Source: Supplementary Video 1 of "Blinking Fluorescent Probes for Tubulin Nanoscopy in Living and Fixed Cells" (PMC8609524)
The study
The authors make small-molecule tubulin probes by linking taxanes, which bind microtubules, to the far-red dye HMSiR, and test them in living and fixed cells with several super-resolution methods. HMSiR is a known dye whose molecules switch on their own between a fluorescent and a dark form.

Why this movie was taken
It is raw data for single-molecule localization microscopy. Living, unfixed U-2 OS cells were incubated with 100 nM HMSiR-tubulin (cabazitaxel joined to HMSiR by a C6 linker) for 1 h and imaged without washing at room temperature, with 640 nm excitation in Hilo (inclined) illumination. Single panel. Signal comes from the probe; the paper does not explain the magenta and white display colours. Acquisition was 100 Hz, 2500 frames (25 s); the printed clock runs from 0.00 to 24.95 s, and many frames in the file appear to be repeats. Scale bar 2 µm.

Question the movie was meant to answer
How does the probe's fluorescence behave in space and time in living cells under continuous illumination?

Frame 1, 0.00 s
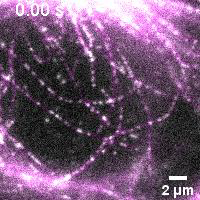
Microtubules in this living U-2 OS cell carry a taxane probe whose dye switches on and off by itself. These hollow polymers of αβ-tubulin, about 25 nm wide, serve as transport tracks and normally grow and shrink at their ends. Taxanes are known to bind β-tubulin on the luminal side and stabilise the lattice, so the probe may also damp those dynamics. In HMSiR, a hydroxymethyl group closes onto the dye core to give a dark form and reopens to give a fluorescent one; from other work, most molecules are dark at physiological pH. The experiment asks whether enough bound probes switch on, separately and repeatedly, to map the polymer without washing.

At the start, microtubules are already labelled after the hour's incubation. Curved, crossing filaments cross a sparsely labelled region, possibly over or under the nucleus, and many look beaded, as expected if only scattered probes along each lattice are emitting. Each bead could be one molecule or several within the diffraction limit. Along the borders of this region, the signal merges into bright bands, probably crowded microtubules plus out-of-focus light, where single emitters cannot be separated. A few isolated spots may mark sparsely lit microtubules or probe bound elsewhere. One frame cannot yet show blinking, and the unexplained two-tone display may combine different signals.

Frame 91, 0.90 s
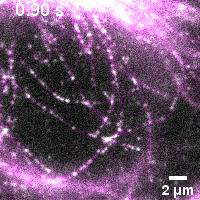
Probe molecules on the microtubules are blinking: the bright beads rearrange almost completely within 0.15 s, while the filaments they lie on stay in place. Different molecules thus appear to take turns marking the same polymer, as HMSiR's spontaneous ring opening and closing predicts. Unwashed probe binding and leaving could contribute, and these frames cannot separate the two.

The beads do not advance in order along the tracks, which argues against cargo transport. Nor do gaps mean broken polymer: the curved microtubule beside the dark area breaks into fragments, then is traced again at 0.75 s, far too fast for disassembly and regrowth. At room temperature with a taxane, any real growth in 0.9 s would probably be too small to see.

Where microtubules cross, a bright patch at 0.90 s probably reflects several molecules emitting together, so localization would be poorer there. The darker tone along the filaments does not change at all while the beads come and go, so it is probably a fixed reference image laid under every frame. It shows where labelled polymer lies, but only the changing beads report current emission.

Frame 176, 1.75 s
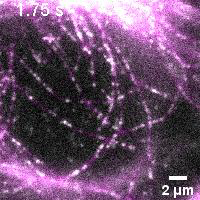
Probe on the microtubules keeps blinking with about as many lit sites as at the start, so the dark form or fresh probe from the medium is still replenishing them after nearly two seconds of illumination. Total light has nevertheless slipped by about 7%, mostly in the diffuse glow, which suggests that bleaching or loss of probe has begun. The long curved microtubule across the dark region carries beads along much of its length at 1.60 s, but only a few clusters at 1.75 s. Meanwhile, the microtubule along the region's far edge, previously sparse, is now marked over several micrometres. That is probably sampling of existing polymer, since growth could not cover that distance in 0.15 s.

The beads keep returning to the same lines, so thermal bending or motor-driven movement of the filaments is small on this timescale. The unchanging darker tone cannot show this, because it stays the same whatever the beads do.

A small curved structure near the upper left recurs in several frames as a partial ring. It may be a tightly bent microtubule or probe on a vesicle; blinking alone cannot distinguish them. Faint, brief spots off the filaments may be unbound or nonspecifically bound probe, or noise.

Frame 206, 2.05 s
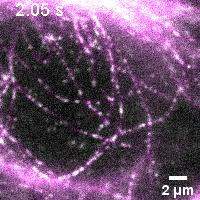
Probe molecules keep switching on the same microtubule network, and the blinking now separates two microtubules that cross in the upper dark region. From 1.80 to 1.90 s, beads mostly trace the one descending toward the lower left; from 1.95 s they mostly mark the other, descending toward the lower right, while the first fades. Each route lights over more than a micrometre within 0.05–0.1 s, too fast for growth, so both polymers were probably present throughout, with different bound probes emitting in turn.

Along the long curved microtubule, the bright middle cluster of 1.75 s is gone and beads now mark segments on either side. The lower arc fills in almost continuously by 2.00 s, presumably because more of its probes happen to be lit together. Several neighbouring sites lighting together could be chance, though slight movement through the inclined light sheet is also possible.

The partial ring dims by 2.05 s, but the bright patch beside it persists, perhaps reflecting dense probe on overlapping microtubules or an organelle.

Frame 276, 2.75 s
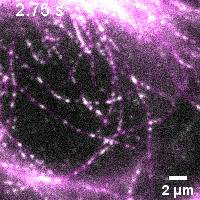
Probe molecules go on switching along a nearly stationary network, and the successive lit sites now help resolve a junction in the middle of the dark region. At 2.05 s, the microtubule arriving from the left seemed to turn down into a diagonal one; at 2.15 s, beads run straight across toward the long curved microtubule, and part of that link lights again at 2.65 and 2.75 s. The junction is probably two overlapping polymers rather than a branch, since branched microtubules are uncommon in interphase cells. The diagonal one fades and is strongly beaded again by 2.75 s, consistent with renewed emission from intact polymer.

The arc's right-hand arm is sparse at 2.65 s, relights at 2.70 s and is sparse again at 2.75 s, while neighbouring microtubules stay well marked. Such quick recovery points to probe switching on intact polymer rather than disassembly or lasting bleaching there. Across the network, nearly as many sites are lit as at the start, but total light has fallen by about 12%, so some bleaching or probe loss is already under way.

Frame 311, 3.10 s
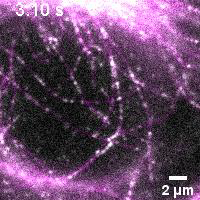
The probes keep switching on a nearly fixed network, and their changing pattern supports the two-microtubule reading of the crossing in the upper dark region. Emitters mark a short stretch leaning toward the lower left at 2.85 s; by 3.00 s the lower-right segment shines strongly. That segment dims but stays marked through 3.10 s, so some sites emit for, or are relit within, about 0.1 s.

At the lower junction, probes light the microtubule continuing rightward from 2.80 to 3.00 s, as expected if polymers cross rather than end there. By 3.10 s that stretch is faint, while two closely offset segments brighten on the diagonal, perhaps neighbouring microtubules about half a micrometre apart.

The curved microtubule at the region's right edge regains beads from 2.85 to 3.00 s, then dims again. This recovery argues against permanent local bleaching or disassembly; probe switching or exchange is more likely, though small focus shifts remain possible.

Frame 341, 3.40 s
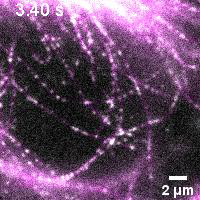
Probes on the stationary network now light a microtubule that earlier emission had barely sampled. From 3.20 s, emitters mark a path rising from the lower end of the short central diagonal. At 3.25 s they mark its continuation down toward the long arc, and at 3.30 s both parts show together. A second polymer therefore probably crosses the diagonal here, and the overlap could explain why this spot stays bright. Growth is unlikely, since several micrometres appear within about 0.1 s.

One site on the microtubule entering from the left stays lit and fixed from 3.20 to 3.30 s, weakens at 3.35 s and is dark by 3.40 s. This fits one or a few bound dyes emitting for roughly 0.15 s, though reswitching between samples or probe unbinding is also possible.

Emission also returns along the arc's right-hand arm and around the region's right edge by 3.40 s, again showing that dim stretches were intact polymer with few lit probes.

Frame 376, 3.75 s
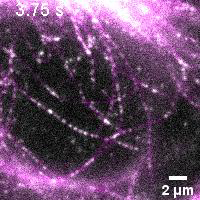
Probes on the nearly fixed network keep taking turns, and now show that the microtubule entering from the left crosses the long arc. Its beads are patchy at 3.65 s, then fill most of its length by 3.75 s. They resume beyond the arc toward the lower right, a continuation also marked at 3.60 s, while the arc around the crossing dims.

The central diagonal likewise extends up past the horizontal link: emitters mark that upper stretch from 3.60 s as the link's bright sites, strong at 3.45–3.50 s, fade. Nearby, the descending microtubule resolves into two strands at 3.70 s, probably separate polymers diverging.

Repeated relighting along the same path is the real evidence that polymer is present between flashes. The steady darker tone adds nothing about the moment, since it neither fades nor brightens with the beads. Total light is now about 16% below the start although almost as many sites are lit, so each flash or the diffuse glow has weakened rather than the number of lit places.

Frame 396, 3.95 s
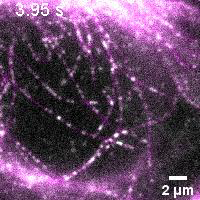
Probes on the stationary network now light one polymer's route through the central junction in a single frame. At 3.85 s, beads run from the microtubule on the left, around its gentle bend and straight along the horizontal link, supporting the earlier reading of a filament crossing the diagonal rather than turning into it.

The polymer crossing the diagonal's lower end also relights from 3.90 s, and by 3.95 s emitters mark it from near the link down toward the arc. Seeing this route again makes a real microtubule more likely than chance alignment. The bright site at that crossing is largely dark by 3.95 s, however, so overlap may raise the odds of emission there but does not keep it lit, as I had suggested.

Emission is also uncoordinated between filaments: the microtubule entering from the left is densely beaded at 3.80 s and sparse by 3.95 s, while the lower arc fills in. That fits local switching or probe exchange better than overall bleaching.

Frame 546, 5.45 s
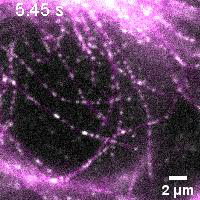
Probes on the stationary network keep switching, and longer sampling now shows the central diagonal probably continuing to the long arc. At 4.70 s emitters line up past its apparent lower end for nearly 2 µm, as they did at 3.80–3.85 s, then leave most of that stretch dark by 4.95 s. Growth and loss of that much polymer within half a second is far beyond known microtubule rates. The diagonal's lower end therefore seems to be a place where this continuation and the crossing polymer overlap, rather than an end.

The arc's right-hand arm is beaded up to the region's edge at 4.45–4.70 s and partly dims later. Beads beyond the arc at 4.95 and 5.20 s again support the crossing by the microtubule entering from the left. The horizontal link is relit by 5.45 s.

The site at the diagonal's lower end brightens again at 4.20–4.45 s, then weakens, suggesting several nearby probes. Total light is now nearly a quarter below the start while the number of lit sites has dropped only about 5%. Bleaching or probe loss is thus steady, but switching and perhaps exchange still keep the polymers sampled.

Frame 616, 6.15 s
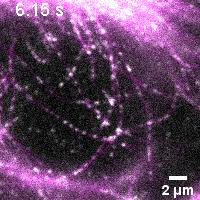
Probes on the nearly stationary network now suggest that the central diagonal belongs to a longer microtubule. At 5.55 s, beads run from the crossing in the upper dark region down its lower-right branch to the horizontal link, in line with the diagonal, which itself is sparse then and beaded by 6.15 s. By that time emitters on the crossing mark the polymer leaning lower left instead, again as expected if two polymers cross there and sites switch independently.

At the diagonal's lower end, emission leads down-left to the microtubule entering from the left at 5.70 s. At 5.90 s beads leave on both sides, down-left and down-right, so a crossing polymer and the diagonal's own continuation are both likely.

By 6.15 s bright patches cluster at these overlaps and at the arc crossing, probably several unresolved probes emitting together. Elsewhere beads are renewed, but total light is about a quarter below the start, so bleaching or probe loss runs beneath the blinking; switching and probe exchange remain indistinguishable.

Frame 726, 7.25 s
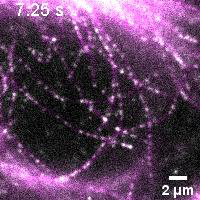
Probes on the nearly fixed network now give the clearest evidence yet that a second microtubule crosses the diagonal's lower end. At 6.50 s emitters leave that point both up-right, toward the right end of the horizontal link, and down-left, to the microtubule entering from the left near the arc. At 6.70 s the upper-right strand and the diagonal light together as a V. By 7.25 s most of the crossing strand is faint while the diagonal's lower end is bright.

The microtubule entering from the left relights beyond the arc at 7.05 and 7.25 s, strengthening that crossing too. Its emission now stops about 0.5 µm short of where it reached in the first second, so its free end is probably shortening or tilting out of the light sheet, even with a taxane bound.

At 6.90 s and again at 7.25 s, beads also run from the upper descending microtubule onto a path heading down-right, probably an overlapping polymer. Several micrometres light up within 0.2 s, too fast for growth. Light has fallen by almost 30% while most sites are still being relit, so switching, perhaps with probe exchange, only partly offsets bleaching.

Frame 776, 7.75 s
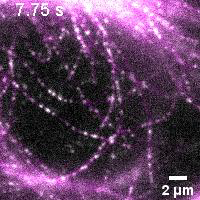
Probes on the nearly stationary network now mark all four arms of the crossing in the upper dark region, strengthening the case for two overlapping microtubules. Emitters extend down-right toward the diagonal at 7.35 s, light the upper-left arm at 7.50–7.60 s, then trace the other polymer from upper right to lower left at 7.65 s.

The two descending strands also separate. At 7.60 and again at 7.75 s, beads follow one as it curves down-left to the diagonal's lower end. The crossing strand I had led up toward the horizontal link is therefore probably this microtubule's continuation. The second strand stays to its right, and beads at 7.50 s suggest that it may join the path of the lower arc, though overlapping polymers would look the same.

By 7.75 s the gently bent microtubule and the one entering from the left are strongly beaded, the horizontal link is sparse, and the arc's right-hand arm has dimmed since 7.65 s. Local switching or probe exchange explains this redistribution; it runs on top of a slow loss of total light, now about 30%.

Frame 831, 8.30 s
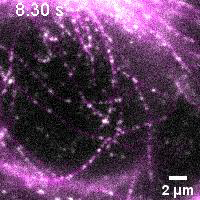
Probes on the nearly stationary network now suggest that the paths heading down-right from the upper descending microtubule are two polymers that cross. At 7.95–8.00 s, emitters mark a steep one beside the descending microtubule, which at 7.85 and 8.30 s is marked further down to the vertical microtubule crossing the arc's right-hand arm. At 7.95–8.00 s they also mark a shallower course toward the region's edge, as expected if a second microtubule overlaps there.

The horizontal link lights strongly at 8.20 s and reaches past the descending strands, so that polymer continues toward the right; by 8.30 s only separated beads remain.

The short filament below the upper bundle is sampled in pieces from 7.95 s, but its emitters repeatedly stop near the same place. That could be a microtubule end with little growth, or where the polymer leaves the light sheet. By contrast, the microtubule entering from the left now stops about 1 µm short of its first reach beyond the arc. That averages about 0.1 µm/s, plausible for shortening, while the fixed neighbours argue against a general focus change. Its main length is beaded until 8.20 s, then sparse. Total light is about a third below the start.

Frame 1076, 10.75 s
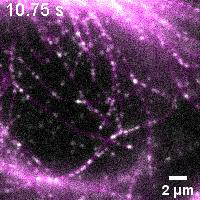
Probes on the nearly stationary network now confirm several routes that earlier sampling only hinted at. At 9.50 s, emitters trace the microtubule entering from the left across the arc and on toward the lower right in one frame, while the arc itself is sparse. By 10.75 s most of that microtubule is dark and the arc near the crossing is strongly lit, as expected for two polymers whose probes switch independently. Beyond the arc its emission still stops about 1 µm short of its first reach, so the shortening or tilting of that end has paused.

At 9.95 s, the right-hand descending strand bends smoothly into the lower arc. This strengthens the idea that it joins that path, so the arc's lower part may be two overlapping microtubules, which could help explain its frequent dense beading.

The shallower route toward the region's edge is beaded at 9.50 s and again at 10.35–10.75 s, supporting a polymer separate from the steep one. The short filament below the upper bundle is still lit only to about the same place, so a stable end or exit from the light sheet remains plausible. About 12% fewer sites are lit than at the start and total light is nearly 40% lower, so replenishment no longer hides the loss.

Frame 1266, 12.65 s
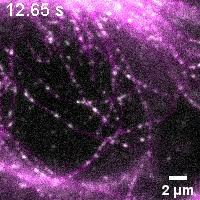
Probes on the nearly stationary network keep switching halfway through the recording, and now trace the steep route beside the upper descending microtubule. At 12.35 s, emitters follow it down across the arc's right-hand arm into the vertical microtubule, and its upper part is marked again at 12.65 s. This strengthens the single-polymer reading. At 11.70 s they favour the shallower route instead, as expected for a separate overlapping microtubule.

In the upper bundle, two densely lit strands converge at 11.70 s and their strong emission stops near the same place from 11.05 to 12.35 s. The short filament continues faintly below. One strand may end or tilt out of the light sheet there while another continues; a stable end remains unproven.

The microtubule entering from the left is relit by 11.05 s. The arc is marked almost throughout at 12.35 s, and by 12.65 s only its outer right-hand arm has gone sparse. Such renewal shows that reversible switching or probe exchange still works, although total light has fallen by over 40% and about 15% fewer sites are lit.

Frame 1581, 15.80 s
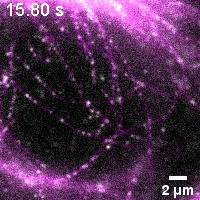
Probes on the nearly stationary network keep switching, and now link the short filament below the upper bundle more firmly to that bundle. At 14.75 and 15.80 s, emitters run from the converging strands straight down it, so it is probably a continuation of one of them. They again stop at the place where they have stopped from the start. An end growing at typical 37 °C rates would probably have advanced a micrometre or more; a pause, room temperature, taxane stabilisation or exit from the light sheet could all explain its absence.

In the upper dark region, emitters mark several arms of the crossing at 14.75 s, then almost none near it at 15.30 s, although both polymers had been sampled repeatedly before: a dark stretch means no lit probes, not missing polymer. By 15.80 s beads also descend from the diagonal's lower end to the microtubule entering from the left, supporting that route again.

The arc's right-hand arm, lit to the region's edge at 13.20–13.70 s and again at 15.30 s, is now sparse. Network-wide, total light is about half the starting value and a fifth fewer sites are lit, as progressive bleaching or probe loss would produce.

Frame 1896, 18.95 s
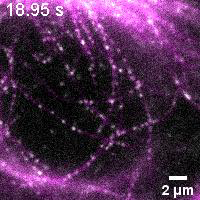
Probes on the nearly stationary network are still switching after 19 s of illumination, and now trace the steep route almost unbroken. At 18.95 s, emitters follow it from beside the upper descending microtubule, across the arc's right-hand arm and into the vertical microtubule, after partial marking at 17.40 s. One continuous polymer is now the best reading.

In the upper dark region, emitters mark the upper-right to lower-left polymer at 16.30 and 18.40 s, both upper arms at 17.90 s, and mainly the upper-left arm at 18.95 s, again fitting independently switching sites on two microtubules. The upper-right arm used to be lit up to the bundle, but since about 17.5 s its emission stops roughly 0.5 µm short. That end has probably shortened or tilted out of the light sheet.

The short filament is lit to the same end at 17.90–18.40 s, so neither growth nor shrinkage shows there.

A tightly curved path, perhaps the earlier partial ring, recurs at 17.90 and 18.95 s. Its emitters keep returning to one narrow curve that runs on into a straighter tail, which favours a bent microtubule over a vesicle. The arc's right-hand arm has regained emitters, though total light is half of what it was.

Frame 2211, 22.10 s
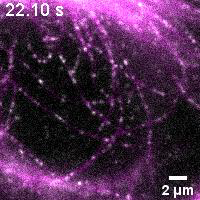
Probes on the nearly stationary network keep switching after 22 s of illumination, and now strengthen the case that the central diagonal reaches and crosses the long arc. Emitters link its lower end to the arc at 20.00 s and again at 21.05 s, when more lie down-right beyond it, on a line that has been sampled several times before.

The two descending strands are lit side by side at 21.60 s, with emission on the right-hand one still leading into the lower arc at 22.10 s. Nearby, the shallower route is marked at 21.60 s; by 22.10 s both it and the steep route carry scattered beads.

The short filament is lit to its usual end at 19.50 and 21.60 s. A faint second strand now lies close beside it, sampled over 2 µm or more, where early emitters marked only a short stub; it could be a growing microtubule or one drifting into the light sheet. The lower arc, densely beaded at 20.50 s, is sparser by 22.10 s, while emitters renew around the upper crossing and partial ring. Local switching or probe exchange explains these swaps, but a general decline is clear: total light is down by more than half and about a quarter fewer sites are lit.

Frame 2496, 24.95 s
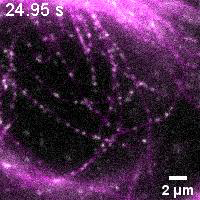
Probes on the nearly stationary network are still switching when the recording ends, so 25 s of illumination has not exhausted the emitters. At 24.95 s, beads mark the microtubule entering from the left almost continuously to the arc, and the arc's right-hand arm is relit. Even so, total light is about 60% below the start and nearly 30% fewer sites are lit; fresh probe from the unwashed medium may hide further bleaching.

The left-hand microtubule with the gentle bend and the horizontal link light together at 24.50 s, again supporting one polymer that crosses the diagonal. Near the shallower route, beads at 22.60 and 24.95 s lead down-left toward this link, along the stretch lit with it at 8.20 s. The same polymer therefore probably runs on under the descending strands toward the region's edge, about 20 µm in all.

At the upper crossing, a compact bright site at 23.05 and 24.00 s is gone at 24.50 s, probably one or a few probes switching off.

Emitters on the short filament still stop at about the same place at 24.00 and 24.95 s, so its end has not detectably moved in 25 s. Beyond the arc, the microtubule entering from the left remains about 1 µm shorter than at the start.

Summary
Microtubules in this living U-2 OS cell were already marked by HMSiR-tubulin at 0.00 s. From other work, the taxane binds β-tubulin on the luminal side, while HMSiR opens into a fluorescent form and closes into a dark one. As expected if few bound dyes emit at once, the polymers looked beaded. By 0.90 s, the beads had rearranged almost completely within 0.15 s while the filaments stayed in place.

Repeated sampling separated overlapping microtubules: the crossing in the upper dark region (1.80–2.05 and 7.35–7.65 s), the gently bent microtubule continuing into the horizontal link (3.85 and 24.50 s), and the left-hand microtubule crossing the arc (9.50 s). The network as a whole shifted by less than about 20 nm over 25 s, perhaps because of room temperature and taxane stabilisation. Two ends did change: the left-hand microtubule lost about 1 µm beyond the arc by 8–9 s, and one arm of the upper crossing lost about 0.5 µm near 17.5 s.

Probes still blinked at 24.95 s, but emission fell steadily from the first second. Total light dropped by about 60% and the number of lit sites by nearly 30%.

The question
The movie answers most of it. In space, emission is mostly confined to microtubules, as sparse beads where polymers are well separated and as merged signal in crowded bands (0.00 and 24.95 s), where emitters overlap. In time, a lit site fades with a time constant of roughly 0.05 s, close to the sampling interval, and different microtubules light independently of one another. The same paths relight throughout, as along the arc and left-hand microtubule at 6.15, 10.75 and 24.95 s. Emission therefore lasts through 25 s of illumination without washing, while weakening continuously: diffuse glow falls by about 60%, signal on filaments by about 45%.

The movie cannot show whether a site goes dark through ring closure, bleaching or probe release, or how much fresh probe contributes. The darker tone does not change with time, so it is a fixed reference image and carries no timing information.

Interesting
First, microtubule ends behave differently. The short filament below the upper bundle keeps the same end for 25 s, while the left-hand microtubule's end beyond the arc retreats about 1 µm by 8–9 s (about 0.1 µm/s), then stops where another filament crosses it. The taxane may leave some ends dynamic, or that end may tilt out of the light sheet. I am confident of the retreat, less of its cause. EB3 imaging at 37 °C, z-stacks and lower probe doses would test this.

Second, the compact patch and partial ring in the upper left (0.00, 3.10, 6.15, 10.75 and 24.95 s) resolve, over all emitters, into thin, tightly bent lines with a radius near 1 µm that stay fixed for 25 s; the patch is where several cross. Bent microtubules are now likelier than probe in an acidic organelle, where low pH should favour HMSiR's open form. Confidence is moderate; a lysosome marker and excess unlabelled taxane would settle it.

Third, the number of lit sites falls less than the light does. Dark or freshly bound probe may refill lit sites while diffuse and crowded probe bleaches. Confidence is high for the decline, low for its cause; raw intensity traces at several laser powers, with dark recovery intervals, would help.

